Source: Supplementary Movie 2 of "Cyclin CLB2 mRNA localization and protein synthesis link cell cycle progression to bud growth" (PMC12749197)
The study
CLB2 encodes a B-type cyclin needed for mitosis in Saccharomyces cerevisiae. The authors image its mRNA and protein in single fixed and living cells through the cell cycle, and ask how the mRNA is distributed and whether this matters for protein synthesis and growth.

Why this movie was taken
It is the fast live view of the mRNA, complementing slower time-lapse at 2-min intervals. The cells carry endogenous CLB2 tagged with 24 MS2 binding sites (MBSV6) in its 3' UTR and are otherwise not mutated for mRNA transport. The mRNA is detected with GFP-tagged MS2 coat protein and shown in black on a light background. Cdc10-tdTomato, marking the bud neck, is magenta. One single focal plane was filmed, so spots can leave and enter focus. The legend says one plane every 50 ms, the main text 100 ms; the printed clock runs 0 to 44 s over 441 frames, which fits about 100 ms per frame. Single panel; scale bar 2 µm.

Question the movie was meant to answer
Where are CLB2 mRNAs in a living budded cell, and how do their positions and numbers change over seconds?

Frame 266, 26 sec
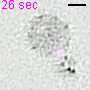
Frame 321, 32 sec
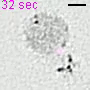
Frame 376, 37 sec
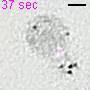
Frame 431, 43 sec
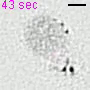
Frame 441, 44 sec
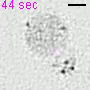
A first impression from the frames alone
A CLB2-MS2 particle stays at the mother's cell edge for many seconds and is not delivered to the bud. Frames: a spot appears at the mother flank near frame 277 and recurs there (frames 302, 315). It is clear in frames 353 to 403 and 428 to 431, sliding only a few tenths of a micrometre. A second spot joins about 1 µm away at frame 431. Inference: something holds RNA-bearing particles at the mother cortex even though transport to the bud is intact. Candidates are cortical ER, an eisosome or other membrane domain, a stalled transport particle, or a translationally distinct mother pool. Persistence could equally mean a clump of coat protein or an MS2 decay fragment, so this bears on whether mother spots should be counted as functional mRNA.

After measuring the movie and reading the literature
A slow RNA-reporter spot lingers at mother's edge
In one budding yeast cell a fluorescent CLB2-RNA reporter spot stays at the mother cell's edge for at least 12 seconds, and in one mother of the paper's slow movie an edge spot is found in every frame for 108 minutes, so such spots may not all be working mRNA, although what they are was not tested.

CLB2 mRNA is carried to the bud, so a reporter spot that stays in the mother invites the question of what holds it. The tests that would answer this - coding-sequence and MS2 probes on the same spot, coat protein without tagged CLB2, organelle markers, 3D tracking - cannot be run on these movies. What follows is one spot in one cell, plus one mother in a second movie.

The spot is real. A kymograph around the drift-corrected rim shows one ridge on the right flank. Independent linking gives 114 detections over frames 291-414, 12.4 s at 100 ms, against 34 for the next mother track; after a short break a track at the same place covers 418-439. A permissive tracker found it in 157 of 157 frames, but that tracker also follows noise, so the contrast is the better evidence: 57.8 against 24-27 for decoys away from visible spots. Before frame 284 its identity is uncertain.

It is not fixed. It slides up to 1.2 um along the edge while its radial position varies by 0.1 um, with a tangential D of about 0.007 um2/s, below the 0.1-0.4 um2/s in the authors' model. Bud particles in the same frames step just as slowly, so slowness is not special; confinement to the rim is. A thin shell of cytoplasm over a vacuole could explain it: the interior there is dim in frames 300-441, but it was not in frames 100-200, so this is conjecture. A cortical anchor is not shown, and 'not delivered to the bud' means little over seconds.

In the slow movie an edge spot on mother A is found in 55 of 55 frames from 12 to 120 min, past the time when cell B has 0-1 spots, with a stated half-life of 3.8 min. Refilling of the site, or a different spot in the late frames, is not excluded: frames are 2 min apart, the search window was wide and no null window was run. The spot is below threshold at 0-8 min and appears as CLB2 mRNA rises, which speaks against a pre-existing body. A persistent MS2 fragment is a fair candidate, a known concern in yeast, though MBSV6 was designed against it and bulk CDS and MBS counts agree.

The paper shows that spot in Fig. 1e without comment; I found no discussion of edge residence in the passages read. The first reader's doubt about mother spots is reasonable; the anchoring idea is unproven. I rate it a new case of a known kind, useful as a caution when few spots are counted.

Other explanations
1. Stable MS2 decay fragment or coat-protein body (about 35% here; about 50% for the Movie 1 spot). For: Movie 1 edge spot in 55/55 frames, including 52-64 min when cell B shows 0-1 spots in the frames counted, against a reported half-life of 3.8 min; decay-fragment accumulation is reported in yeast. Against: CDS and MBS smFISH counts agree with MCP present (4.5 vs 4.9 per cell, r = 0.92), which still allows one per cell; the Movie 1 spot is absent or below threshold at 0-8 min and appears at 10-12 min, while CLB2 mRNA is rising, which fits a freshly made RNA better than a pre-existing body; the main spot is no brighter than bud spots. The Movie 1 search window was tall (about 43 px, 4.6 um), late frames show further rim spots, and a matched null window elsewhere on the rim was not run, so the late frames in particular may be another spot.
2. Specific cortical tether (cortical ER, eisosome) (about 10%). For: rim position. Against: it slides; no marker; Xrn1 at eisosomes was seen only after glucose exhaustion.
3. Different mRNAs passing in turn (about 8%). For: single plane, break at 414-418. Against: one track across 291-414.
4. Transcription site or nuclear-envelope RNA (about 1%): too far out at the edge.
5. Autofluorescence or red bleed-through (about 1%): spot colour-neutral (84/86/83); green autofluorescence not strictly excluded.
A stalled She2/She3 particle cannot be separated from the best reading.

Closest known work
PMC12749197 (source, opened): same cells; reports bud localization and a mother minority, not edge residence.
PMC6913125 (opened), nearest on mechanism: cites Garcia & Parker 2015/2016, Haimovich 2016 and Heinrich 2017 for concerns about MS2-labelled decay fragments in budding yeast; no CLB2, no edge position.
PMC13061047 (opened): MS2 loops may persist after the rest of the mRNA is degraded; MS2V6 was chosen to avoid this; fission yeast.
PMC4374687 (opened): Xrn1 at eisosomes after glucose exhaustion, diffuse in log phase; other molecule and growth state.
PMC4117797 (not opened): She2/Puf6 on ASH1.
PMC4509929 and PMC5843578: not in the open collection, known only through citations.
Left as new: only the description of one slow edge particle and one edge spot recurring for 108 min with the MBSV6 tag. No direct match in searches, which covered open titles and abstracts only.

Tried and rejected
The first Movie 1 tracker followed noise before 74 min; discarded. The second lost the spot at 56 and 64-70 min; replaced by a cell-edge search. The main-movie track before frame 251 is noise-level with large jumps and not used. The 157/157 count was dropped as the main evidence because the permissive tracker also follows noise. A claim of unusual immobility was dropped because bud particles move as slowly. Not run: a matched null window in Movie 1, and measurement of the second spot at frame 431.

